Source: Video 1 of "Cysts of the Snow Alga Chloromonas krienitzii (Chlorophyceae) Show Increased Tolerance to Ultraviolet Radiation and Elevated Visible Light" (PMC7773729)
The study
The authors collect cysts of this green alga from orange snow on mountain snowfields and examine their structure, genetics, life cycle, photosynthesis, pigments and light protection. To follow the life cycle, cysts from two High Tatra samples were kept in the cold in the laboratory until they germinated, and the flagellates released were moved into liquid culture medium.

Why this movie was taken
It belongs to the life-cycle part and films living flagellates (the vegetative, flagella-bearing stage) by light microscopy. It is a single view with no drug treatment and no fluorescent marker; the colours are those of the bright-field image, and green in algal cells is their own pigment. Which sample the cells came from, magnification, frame interval and real duration are not stated for this file; there is no printed clock or scale bar. The paper does not identify the small colourless bodies or the large dark-rimmed round object at top left.

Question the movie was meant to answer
How do the flagellates move, and where are the flagella relative to the direction of travel?

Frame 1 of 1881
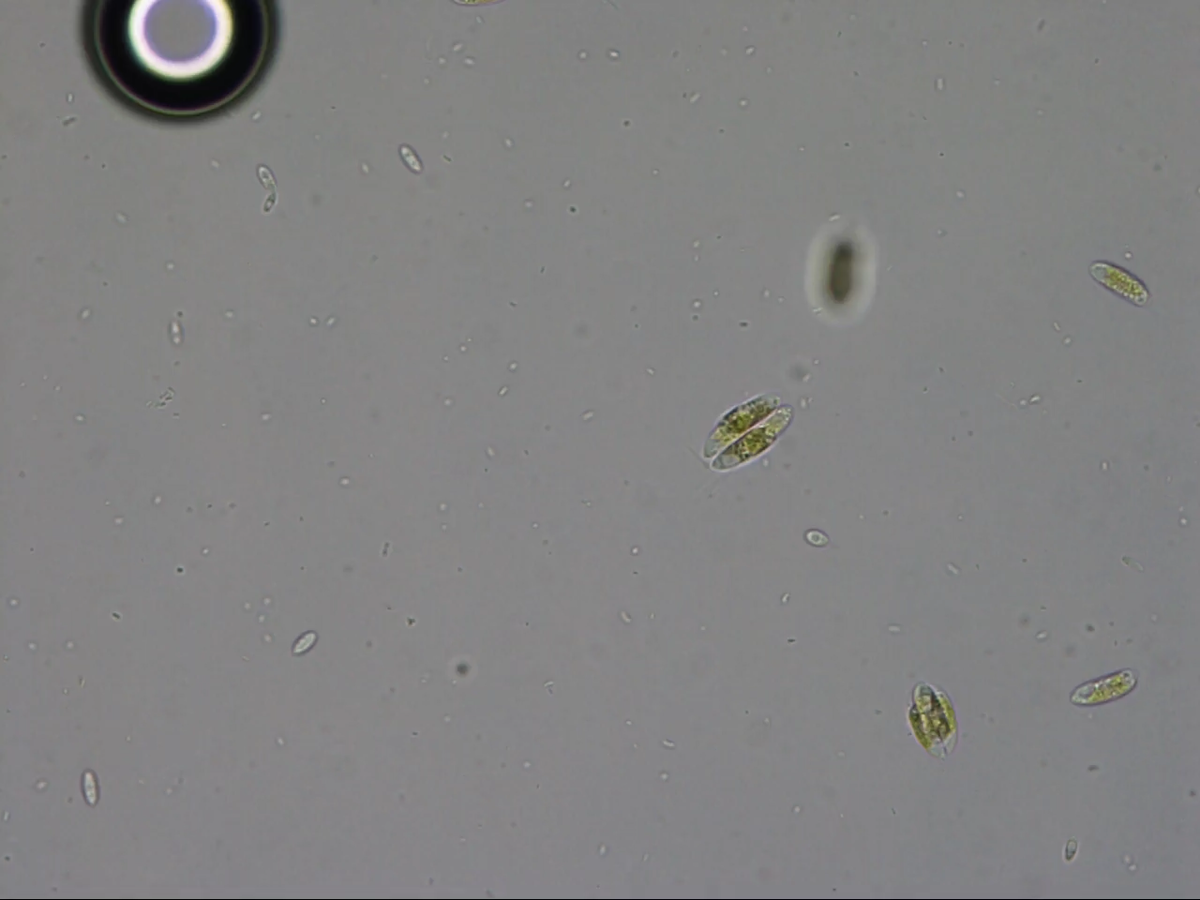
These are living vegetative flagellates of *Chloromonas krienitzii*, the motile, photosynthetic stage that germinates from the orange cysts. From related algae, each cell is expected to carry two equal flagella at its anterior end. In another orange-snow species, *C. hindakii*, that end has no prominent papilla, and the single chloroplast leaves the rounded posterior end partly free (PMC6843554). In *Chlamydomonas*, a breaststroke-like beat normally pulls the cell flagella-first while it rolls about its long axis. In meltwater, such swimming would let the cells adjust their position in the light. The movie asks whether these flagellates swim this way.

The cells here are elongate and green, so chlorophyll dominates and is not masked by the orange carotenoids of the cysts. Several have a paler, chloroplast-poor end, but that could be either pole. Two cells lie side by side along their lengths, and faint threads beyond one end of the pair are probably flagella, a better sign of an anterior pole. They could be daughters still together after division, or a mating pair; one frame cannot decide. A nearby compact group looks like several cells packed together, perhaps daughters not yet released from the mother wall. A dark, blurred cell lies out of the focal plane, so the cells occupy some depth of liquid. The small colourless bodies may be bacteria or other microbes. A single frame cannot show who is swimming.

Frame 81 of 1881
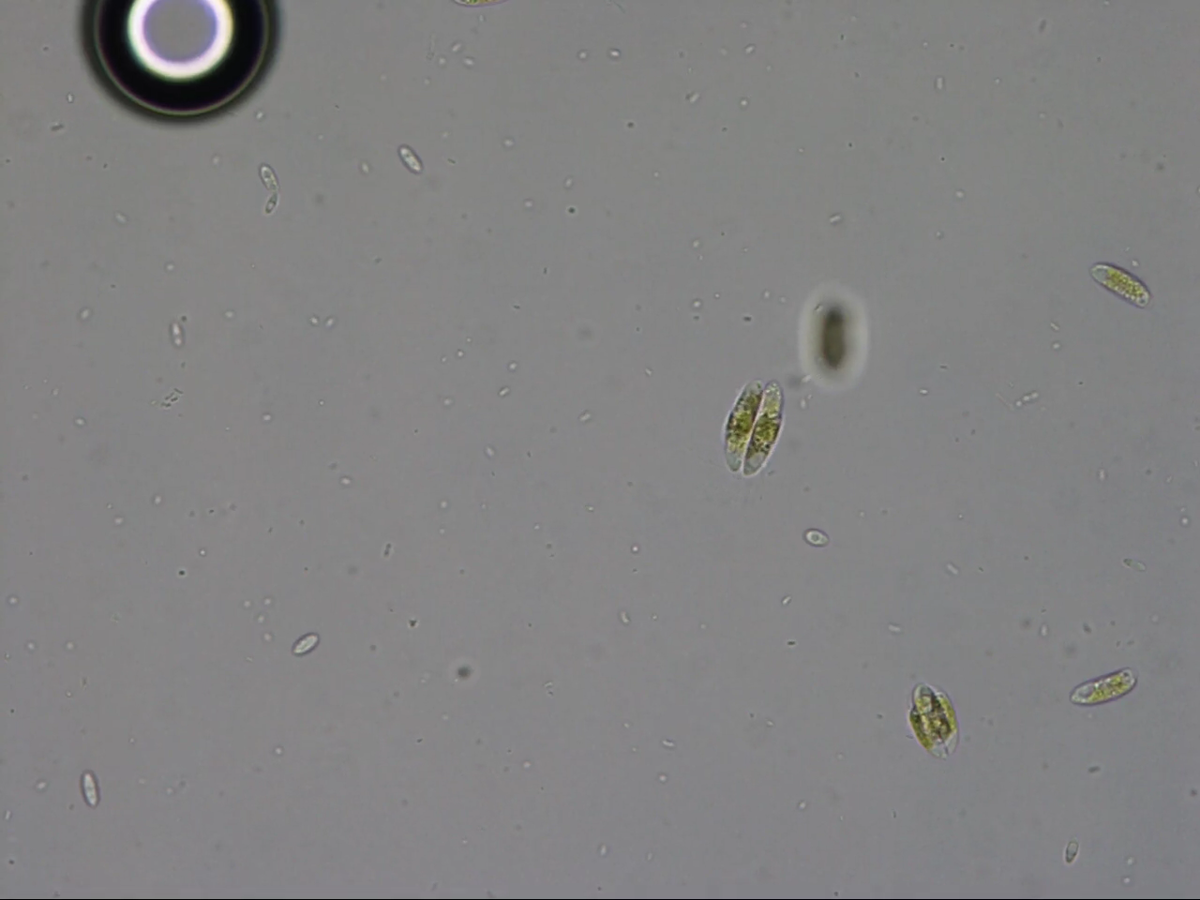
The flagellates are now showing active movement, in two forms. The joined pair pivots in the plane by roughly 35 degrees while its centre barely moves. Both paler ends stay at the same end of the pair, and faint threads again appear just beyond them, supporting the earlier reading of flagella there. Probably the two sets beat unequally, or the pair touches the glass, so thrust becomes torque rather than travel. The cells stay aligned, so they are held together, but this does not separate unreleased daughters from mates.

The out-of-focus cell advances about one body length along its own long axis, toward the pair. The single cells, the packed group and most small bodies keep their places, so bulk flow does not explain this; flagellar propulsion probably does. Its leading pole is too blurred to locate flagella. Both movers pause at the same moments, so the pauses probably come from the recording rather than their beat.

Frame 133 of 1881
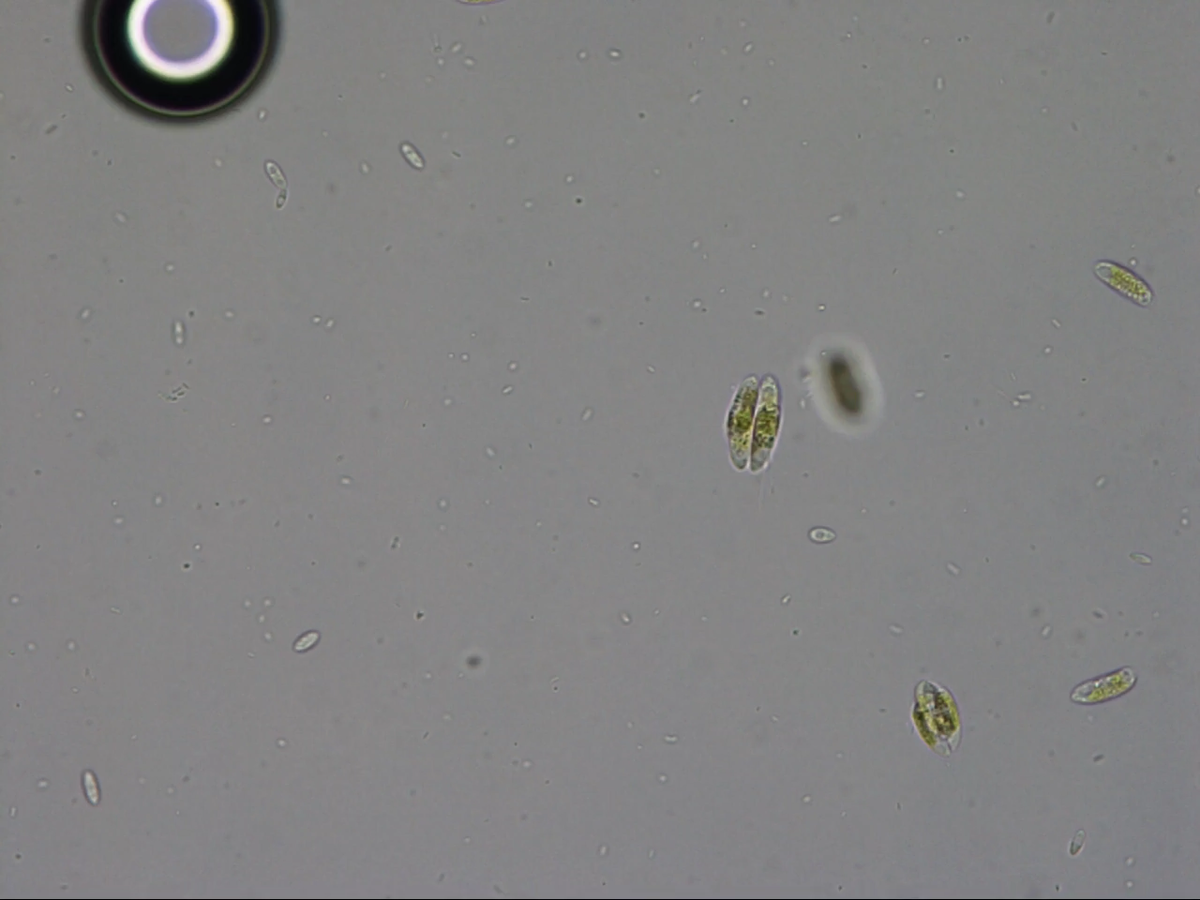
The blurred flagellate keeps swimming and also turns. It advances roughly three-quarters of a body length while its long axis swings by about 20 degrees, so its path now runs alongside the joined pair rather than into it. Uneven thrust from its two flagella could steer it this way, but so could fluid coupling to the pair or to a nearby surface. It remains out of focus, so its leading pole still cannot be matched to flagella.

The pair almost stalls: it pivots by only 5–6 degrees, against more than 35 in the last interval, and gains almost no ground. Its neighbour keeps moving meanwhile, so this is a real loss of torque or an obstruction rather than a pause in the recording. Fine threads extend beyond the same end of the pair as before, which fits flagella there, though whether they come from one cell or both is unclear. The flagella may be beating without effective thrust, or the pair may be partly stuck; the beat itself is not resolved.

The single cells and the packed group barely shift. Small bodies move only slightly, consistent with weak drift and Brownian motion.

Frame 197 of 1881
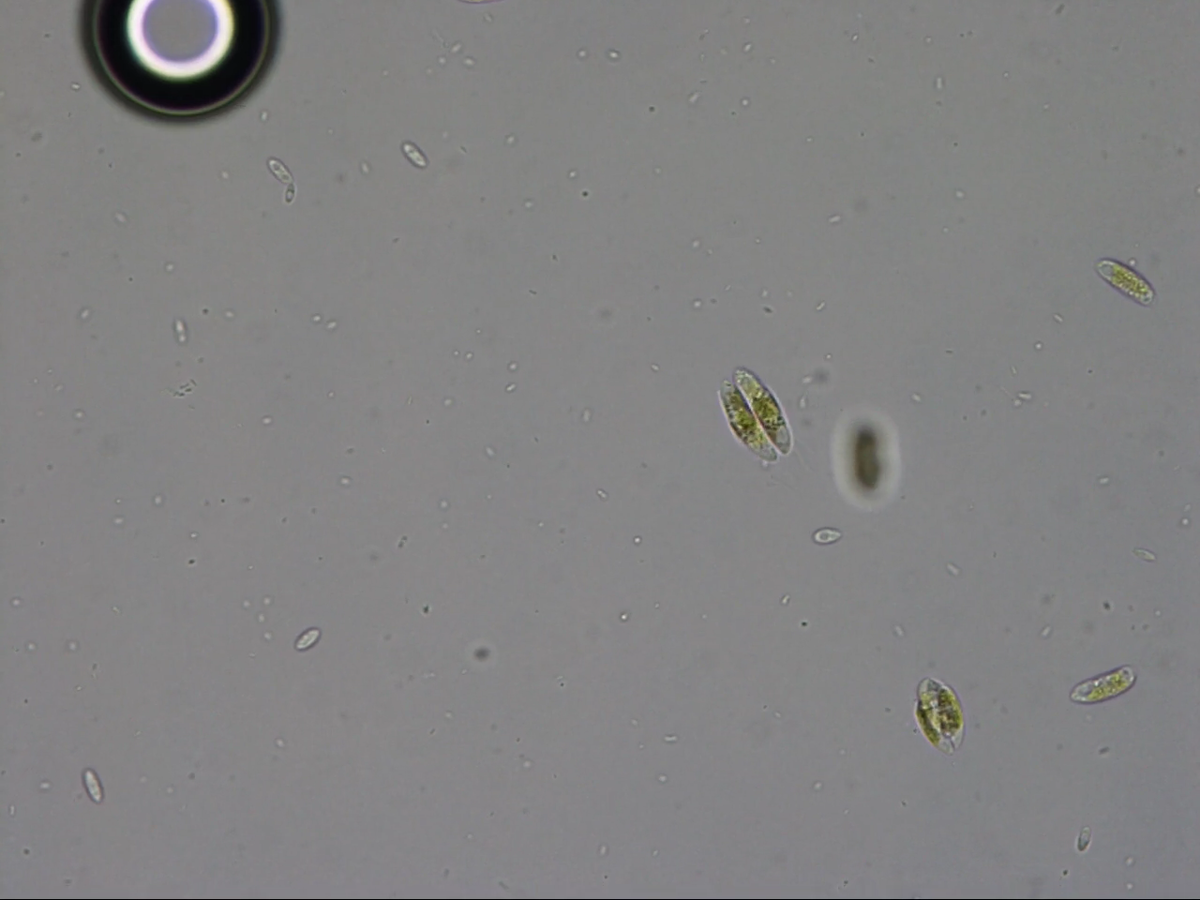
The joined pair breaks out of its near-stall and turns again: it swings roughly 40 degrees in the plane while its centre shifts only slightly. The turn is spread over the interval, about 10–15 degrees per recorded image against about 3 before, while the neighbouring swimmer keeps much the same pace as earlier. The pair's own torque, or its freedom to turn, has therefore changed. The threads stay beyond the same end and swing round with the cells, as attached flagella would. If the two sets beat unequally, forward thrust would become spin, and contact with the glass could hold the centre in place. The individual beats remain unresolved.

The blurred flagellate swims a little over one body length along its long axis, passing the pair and curving gently until its axis lies almost parallel to its path. Small bodies that were close beside it stay behind, so they are neither its flagella nor cargo. Its leading pole still cannot be read.

The single cells and packed group hold their places, so bulk flow is not driving either movement.

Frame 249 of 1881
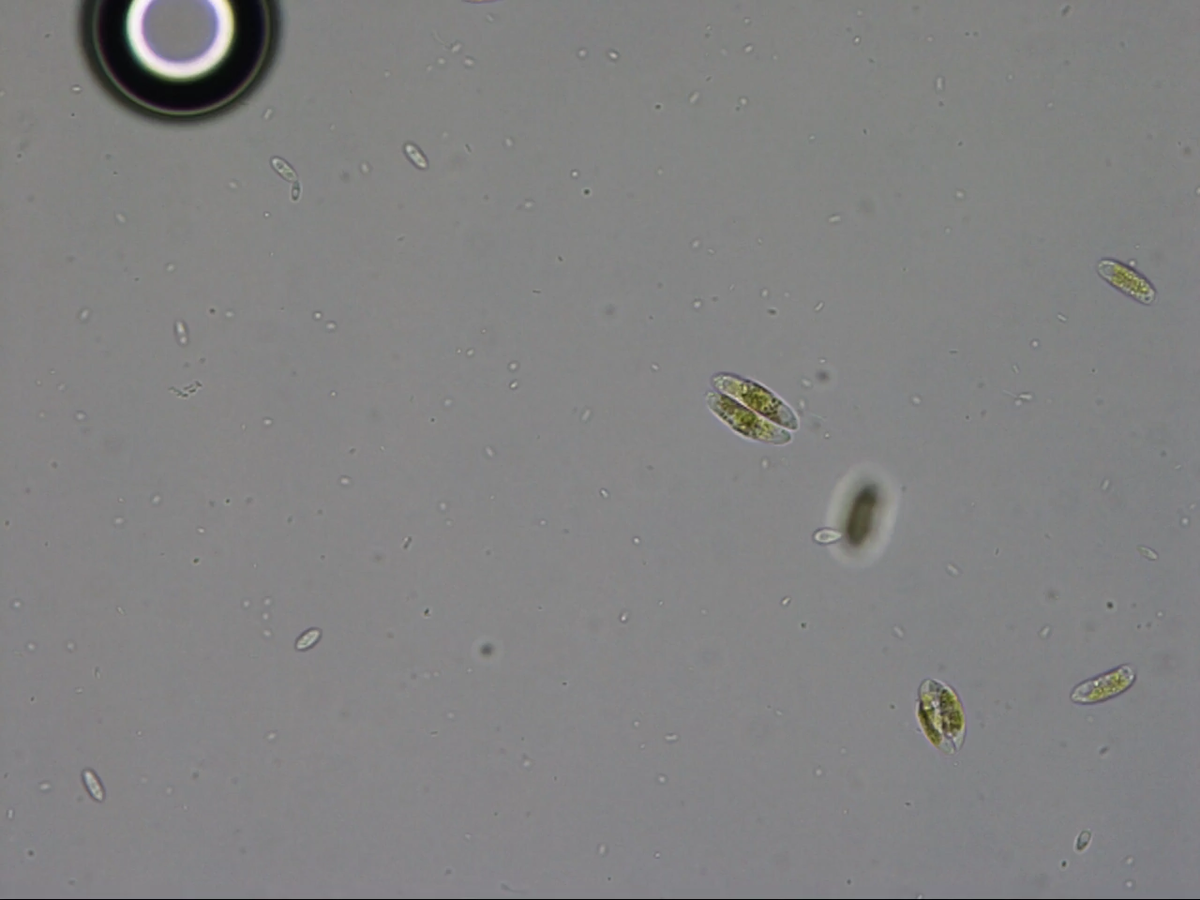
The joined pair keeps spinning almost in place, turning roughly another 30 degrees with its centre shifting only slightly and its cells still aligned side by side. Such sustained rotation is hard to explain by Brownian motion and fits a steady torque, probably from unbalanced flagellar beating, with some contact with the glass perhaps holding it back. The flagella are only faintly visible beyond the same end, so this interval adds little about their beat. Whether the cells are mates or daughters remains undecided.

The blurred flagellate travels just under one more body length at an even pace while its axis tilts by 20–25 degrees, spread evenly over the distance. It curves away from the pair, so attraction between them is not evident. Its image reaches a colourless body that neither shifts nor turns, so they are probably at different depths. Its flagella remain unreadable.

The single cells and packed group stay in place.

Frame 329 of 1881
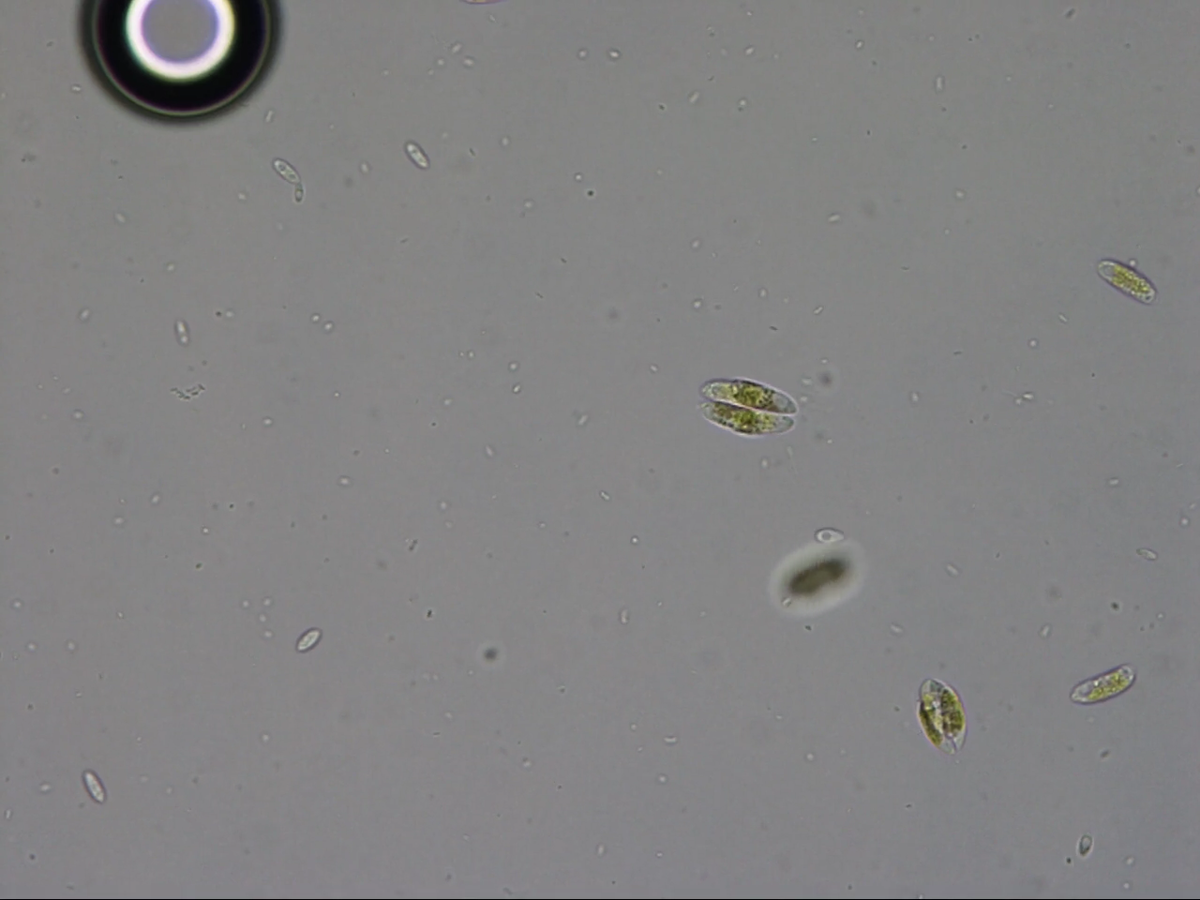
The blurred flagellate is steering hard. It swims about one body length while its long axis swings by roughly 45–50 degrees, slowly at first and then sharply, with over half of the turn at the end. Because the turn tightens while the cell keeps advancing, its two flagella probably pull increasingly unequally. *Chlamydomonas* turns in this way, although a nearby surface could also deflect the cell. The swimmer passes the colourless body, which hardly moves, supporting the view that they lie at different depths. A small particle now overlapping its front was already there before it arrived, so it is not a flagellum, and the leading pole remains unread.

The joined pair keeps pivoting with its centre nearly fixed, but covers only about 20 degrees over a longer interval, so its net torque has weakened. The pair and the swimmer turn in opposite senses while neighbouring cells stay still, which argues against one shared eddy and for each being driven by its own flagella.

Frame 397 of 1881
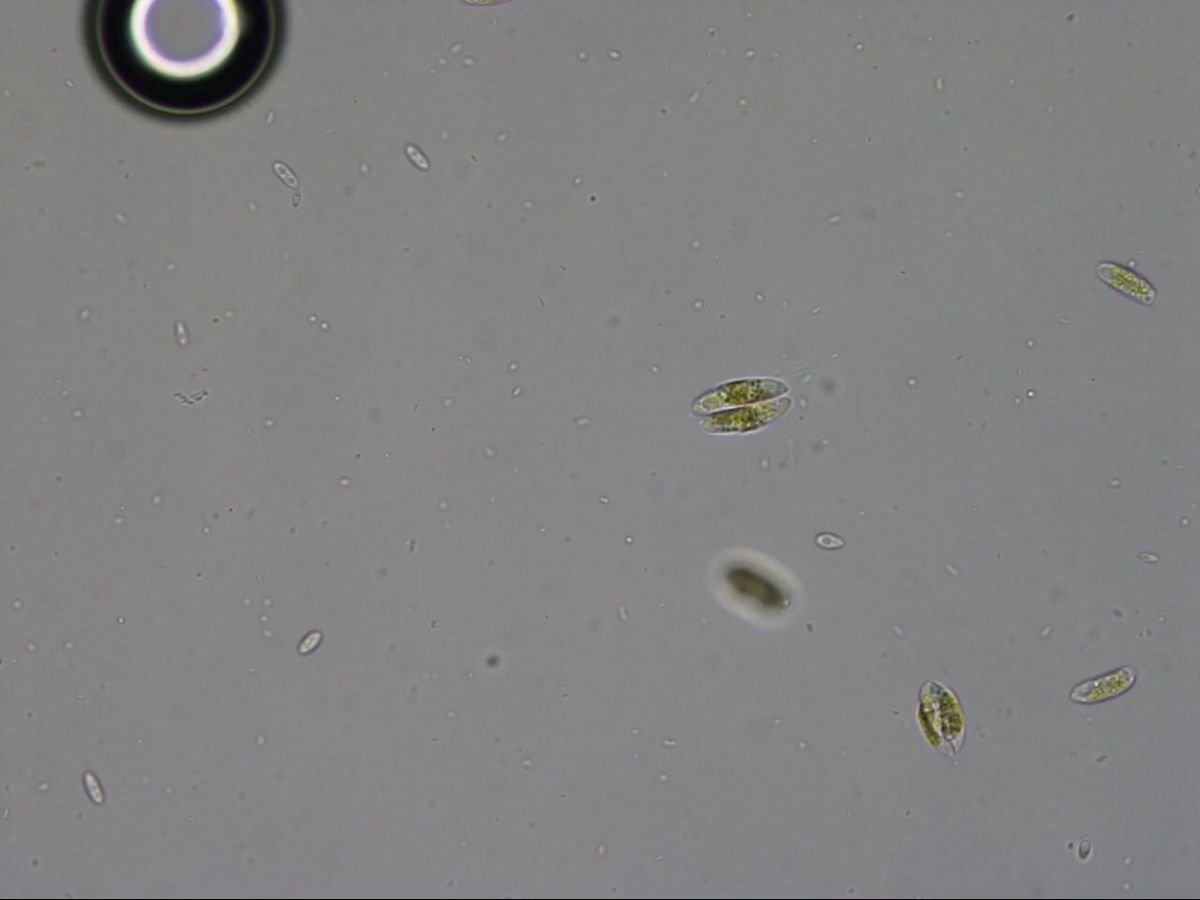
The blurred flagellate prolongs its turn instead of straightening. It swims just under one body length while its axis swings a further 50–55 degrees in the same sense, bending most over the last stretch, so its heading has changed by about 100 degrees over the last two intervals. A cell rolling freely would average a steady flagellar imbalance into a helix, so this sustained bend suggests little rolling, perhaps beside a surface, with one flagellum dominating. The particle that overlapped its front now lies at its rear without having moved, confirming that the cell passed it.

The joined pair continues in its own constant sense, opposite to the swimmer's, and pivots about 25 degrees, with most of it late, so its net torque has partly recovered. Fine threads still trail from the same end of the pair and have turned with it. Another thread to one side does not turn with the cells, so it is not one of their flagella, and no stroke can be read. The single cells and packed group stay put.

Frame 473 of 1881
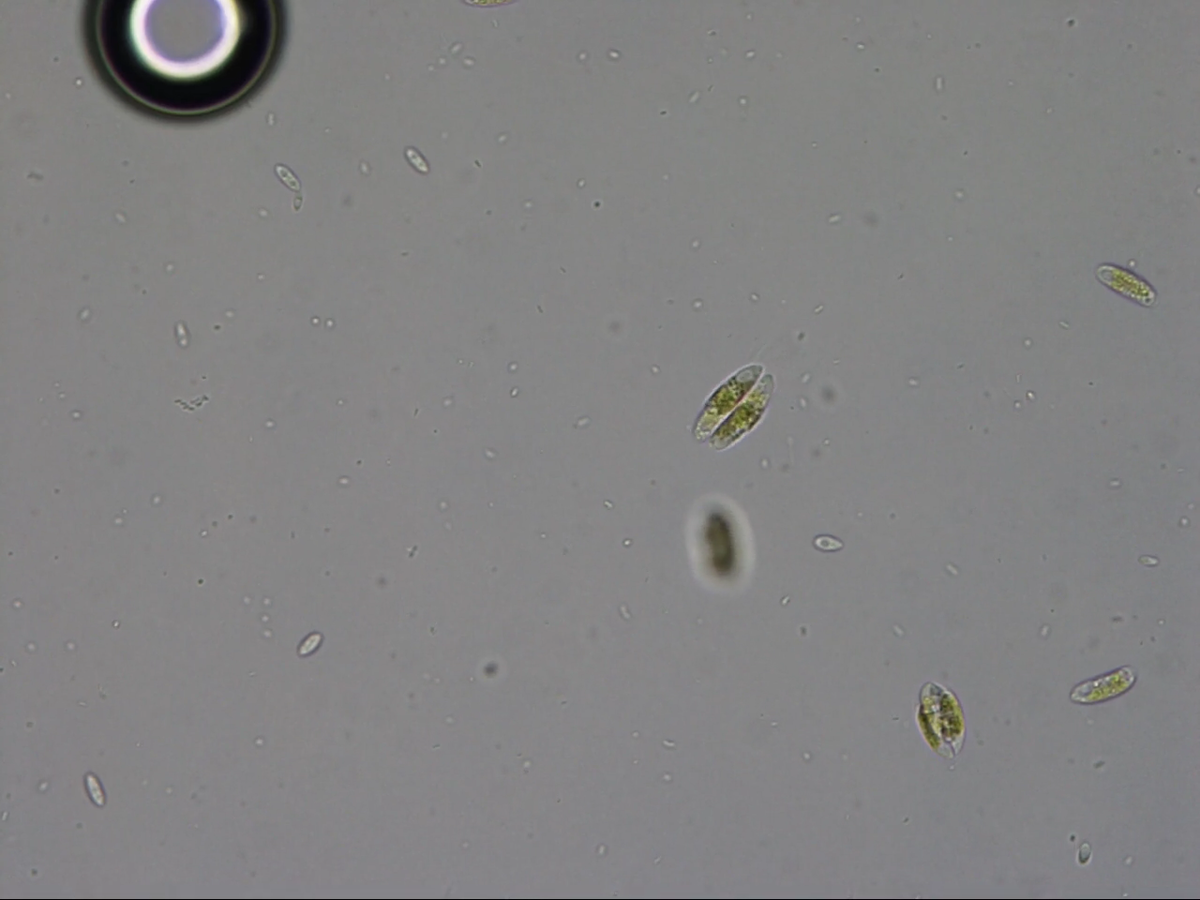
The blurred flagellate continues its tight turn without easing. Its axis swings another 50 degrees or so in the same sense while the cell advances just over three-quarters of a body length. The turn for each distance swum is about as tight as in the last interval, so the imbalance between its flagella, or the hold of a nearby surface, persists. It has now reversed most of its heading and points back toward the joined pair. A curved path is enough to explain this return, so it is not evidence of attraction. The particle at its rear is left behind, as expected for a cell swimming under its own power.

The joined pair pivots about 35 degrees in its usual sense, opposite to the swimmer's, at a fairly even rate, so its torque has been sustained. Faint threads stay beyond the same end through the turn, which supports flagella attached at that end. The single cells and packed group hold still.

